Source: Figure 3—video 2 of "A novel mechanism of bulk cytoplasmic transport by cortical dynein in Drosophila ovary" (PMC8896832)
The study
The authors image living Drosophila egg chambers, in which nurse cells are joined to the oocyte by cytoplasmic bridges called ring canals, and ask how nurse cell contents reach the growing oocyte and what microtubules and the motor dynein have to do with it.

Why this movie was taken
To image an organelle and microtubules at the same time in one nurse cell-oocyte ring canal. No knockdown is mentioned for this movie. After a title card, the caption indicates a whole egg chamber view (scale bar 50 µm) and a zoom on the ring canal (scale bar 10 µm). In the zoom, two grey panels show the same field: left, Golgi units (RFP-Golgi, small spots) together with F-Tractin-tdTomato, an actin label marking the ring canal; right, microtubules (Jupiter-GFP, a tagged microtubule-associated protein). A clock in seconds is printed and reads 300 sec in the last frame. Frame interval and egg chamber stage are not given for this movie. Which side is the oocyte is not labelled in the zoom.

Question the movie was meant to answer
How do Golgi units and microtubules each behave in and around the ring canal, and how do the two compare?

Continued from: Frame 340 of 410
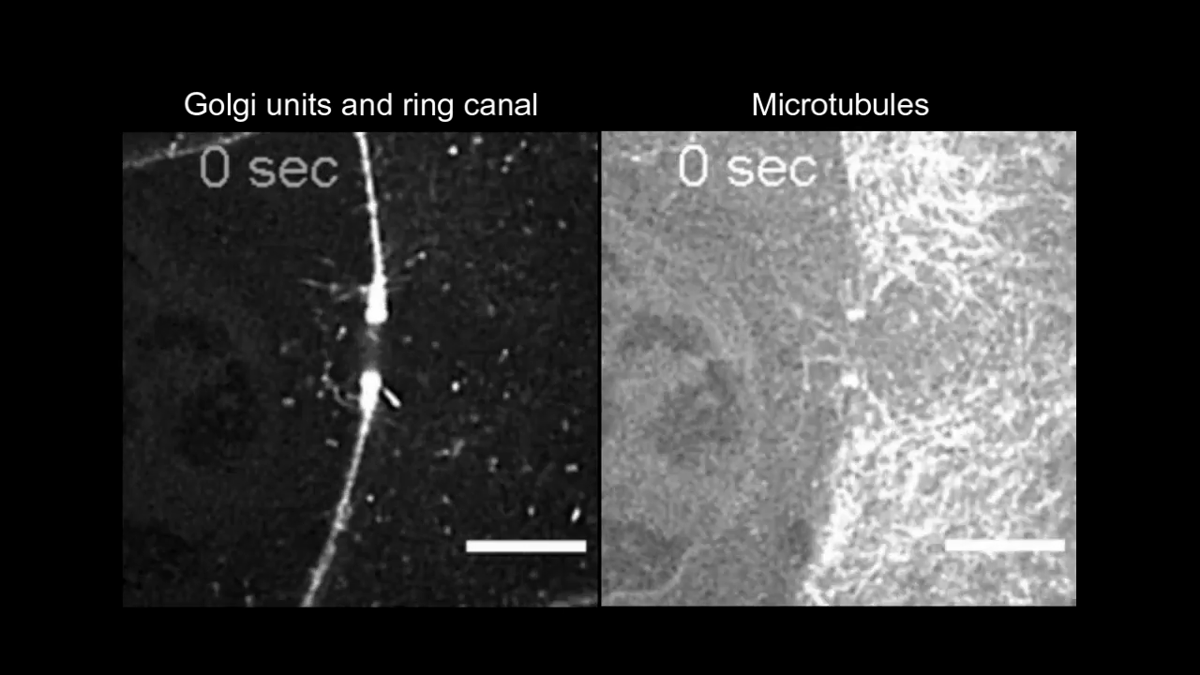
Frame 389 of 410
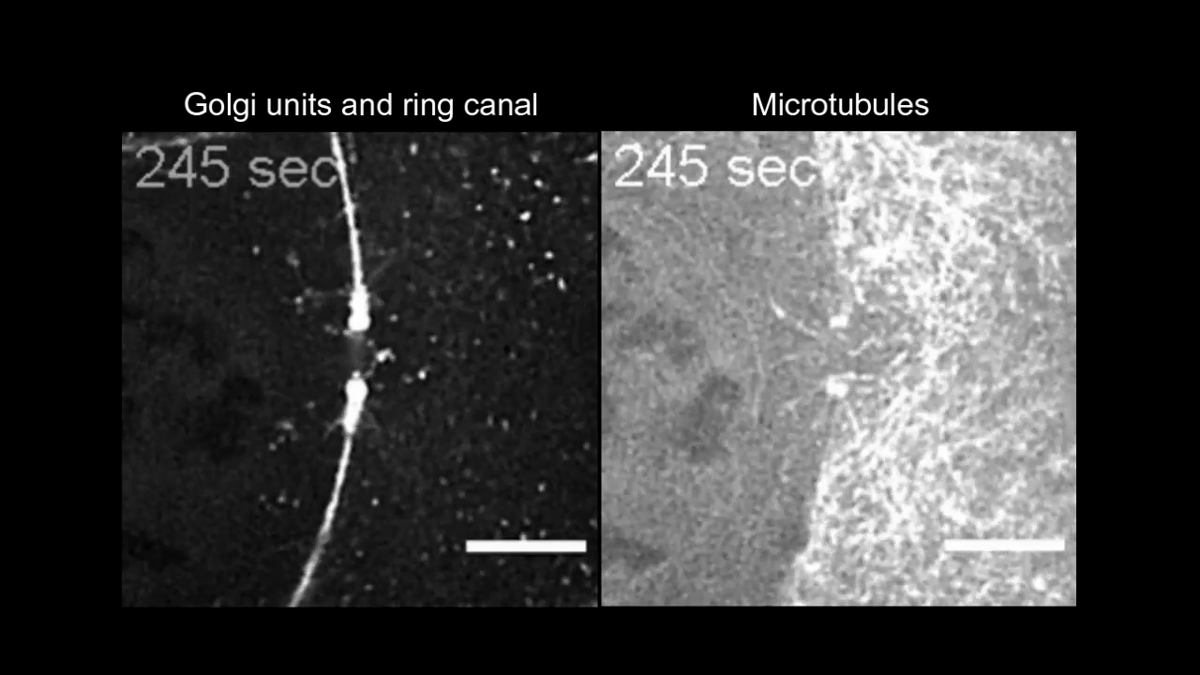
The nurse cell continues to feed Golgi units and filaments into the ring canal. This is a replay of the same 300 s, so it refines the reading without adding an independent test. The Golgi traffic looks intermittent: spots lie within the opening at 40 s, a unit rounds the lower rim into the oocyte at 65–85 s, others gather by the nurse cell side of the lower rim at 125 s, and more occupy the opening at 205 s before a cluster appears just inside the oocyte by 245 s. Net motion around the canal is toward the oocyte, with hardly any unit going back.

The rod beside the lower rim stays put to 80 s, then dwindles and is gone by 205 s. Cargo, if it is Golgi, can thus remain still while neighbours change, so any inflow is uneven or some units are tethered.

A short filament stays in view in the opening from about 75 to 190 s while it creeps inward, its two ends moving together, which marks it as carried. A bent microtubule, or successive ones, outside the upper rim from 125 to 245 s eventually reaches through the opening; sliding, growth and replacement remain possible for that one. In the oocyte, mesh makes the microtubule-poor zone shallowest at 150–175 s, then moves away from the canal so that the zone deepens again.

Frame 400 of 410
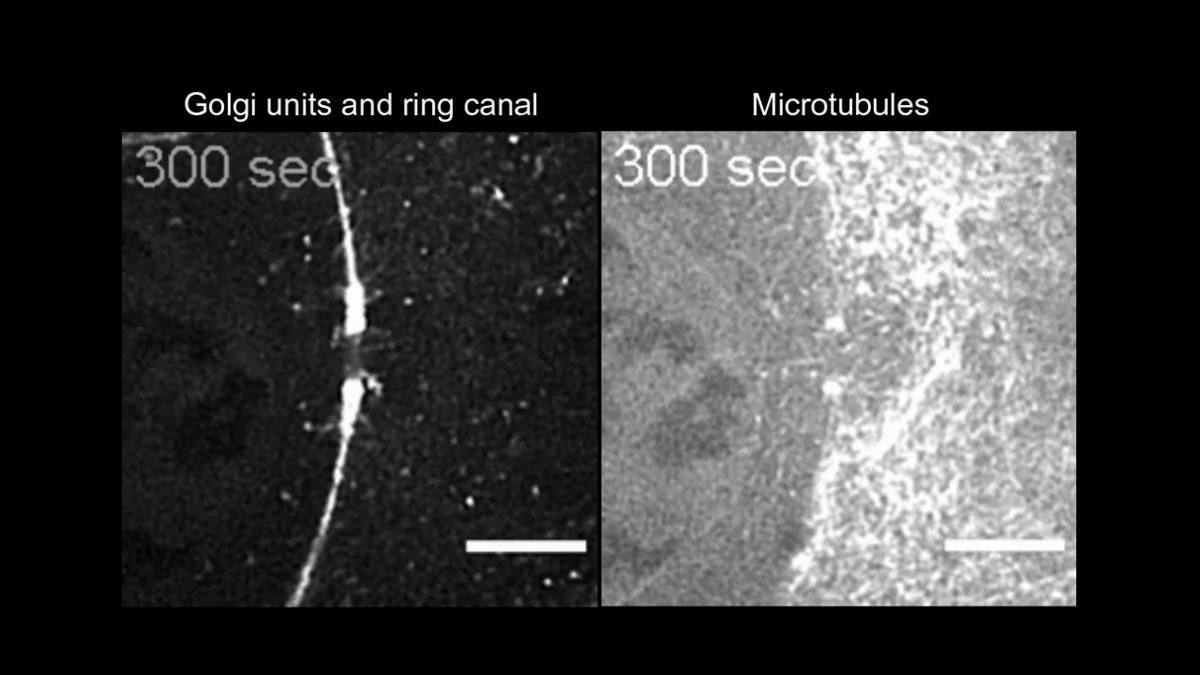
The nurse cell seems to deliver another pulse of Golgi units before this replay ends. The cluster that had been sitting just inside the oocyte holds its place to 265 s and breaks up or leaves focus at 270 s. Golgi spots then lie about 4 µm outside the lower rim at 270–275 s, level with the rim in the opening at 280–285 s, and in a cluster just inside the oocyte by 300 s, so that last cluster is probably a new arrival. Linking these spots would need a few tenths of a micrometre per second, several times faster than units that can be followed continuously, so they may be different units.

Microtubules are present in the same interval. The bent filament outside the upper rim at 245 s is followed at 255 s by wavy filaments reaching into the oocyte, and few remain in the opening by 265 s. Another stays bent around the lower rim through 280 s, then fades, so some filaments may snag while others pass. Sliding, flow, growth and focal loss could all contribute.

In the oocyte, mesh condenses into an oblique strand bordering the microtubule-poor zone about 6–7 µm from the canal, perhaps compacted by inflow or bundled by motors.

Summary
Nurse cells supply the oocyte through actin-rimmed ring canals. In the whole-chamber view (0–300 s), nurse cells do not visibly empty while Golgi units rearrange locally, so any transfer is gradual, unlike late dumping. The oocyte's outline grows by nearly 4% in this section, which slow filling or a focus shift could explain. A large body in the lower nurse cell drifts about 6–7 µm, not toward the oocyte. Jupiter-GFP stays densest along the oocyte's anterior, with a gap facing the canal.

The zoom, covering another 0–300 s on its clock, shows an opening about 4 µm wide with a stable rim. Golgi units gather on the nurse cell side and pass into the oocyte, clearly at 65–85 s and 195–235 s and probably again by 300 s, at up to about 0.1 µm/s when one can be followed. A short filament drifts through the opening with both ends moving, at about 0.02 µm/s, and a bent filament's front advances at about 0.1 µm/s. The oocyte's microtubule-poor zone shrinks from about 8 to 5 µm deep by 150–175 s, then reopens to 6–7 µm as mesh moves away from the canal and condenses into an oblique strand. Both views replay, so repeats are not independent evidence.

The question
Largely answered for motion, not for cause. Golgi units move from nurse cell to oocyte in pulses, with pauses near the rim; almost none go back (zoom, frames 291–295 and 317–325). Microtubules also move toward the oocyte: the short filament in the opening is carried, not growing (frames 293–316), though most longer filaments could also be growing or changing focus. Averaged over the 300 s, both signals drift toward the oocyte at about 0.02 µm/s at the nurse cell mouth and in the opening, and about 0.025 µm/s 5–10 µm inside, but hardly at all in oocyte regions away from the canal. Just inside the oocyte the microtubule pattern may move faster. Weak signal shared between channels may add to the match. The agreement favours microtubules and cytoplasm moving together over Golgi units walking on stationary tracks, but individual speeds vary within the canal. This movie has no dynein perturbation. In a companion movie of the same study, Jupiter-GFP beside the canal of one dynein-depleted chamber shows no net drift, consistent with a need for dynein, although that chamber is also much less developed.

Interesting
1. The oocyte's microtubule mesh leaves a poor zone facing the canal, and strands at its far edge move away from the canal at several hundredths of a micrometre per second. A similar pocket appears in a companion control movie. Incoming nurse cell cytoplasm may displace and compact the mesh, or nucleation may be sparse there. The zone is clear; its cause is a guess. Imaging inert particles together with Jupiter-GFP, and mapping Patronin, which anchors microtubule minus ends at the oocyte cortex [PMC4943857], at several canals would separate these.

2. Fine F-Tractin strands fan from the rim, mostly into the nurse cell, with bright spots and a rod near the rim that linger, and one Golgi cluster slows while a thread links it to the rim. The strands may snag cargo, making delivery pulsed. Confidence is low, because Golgi and actin share a panel. Separately coloured labels and local actin disruption would test it.

3. In the lower nurse cell, a large body moves at only hundredths of a micrometre per second, far slower than typical dynein runs, while smaller Golgi units nearby rearrange. Slow cytoplasmic movement may carry it, size may limit it, or it may be tethered. Confidence is moderate about mobility, low about identity. Tracking inert beads of graded size, with and without dynein, would test it.

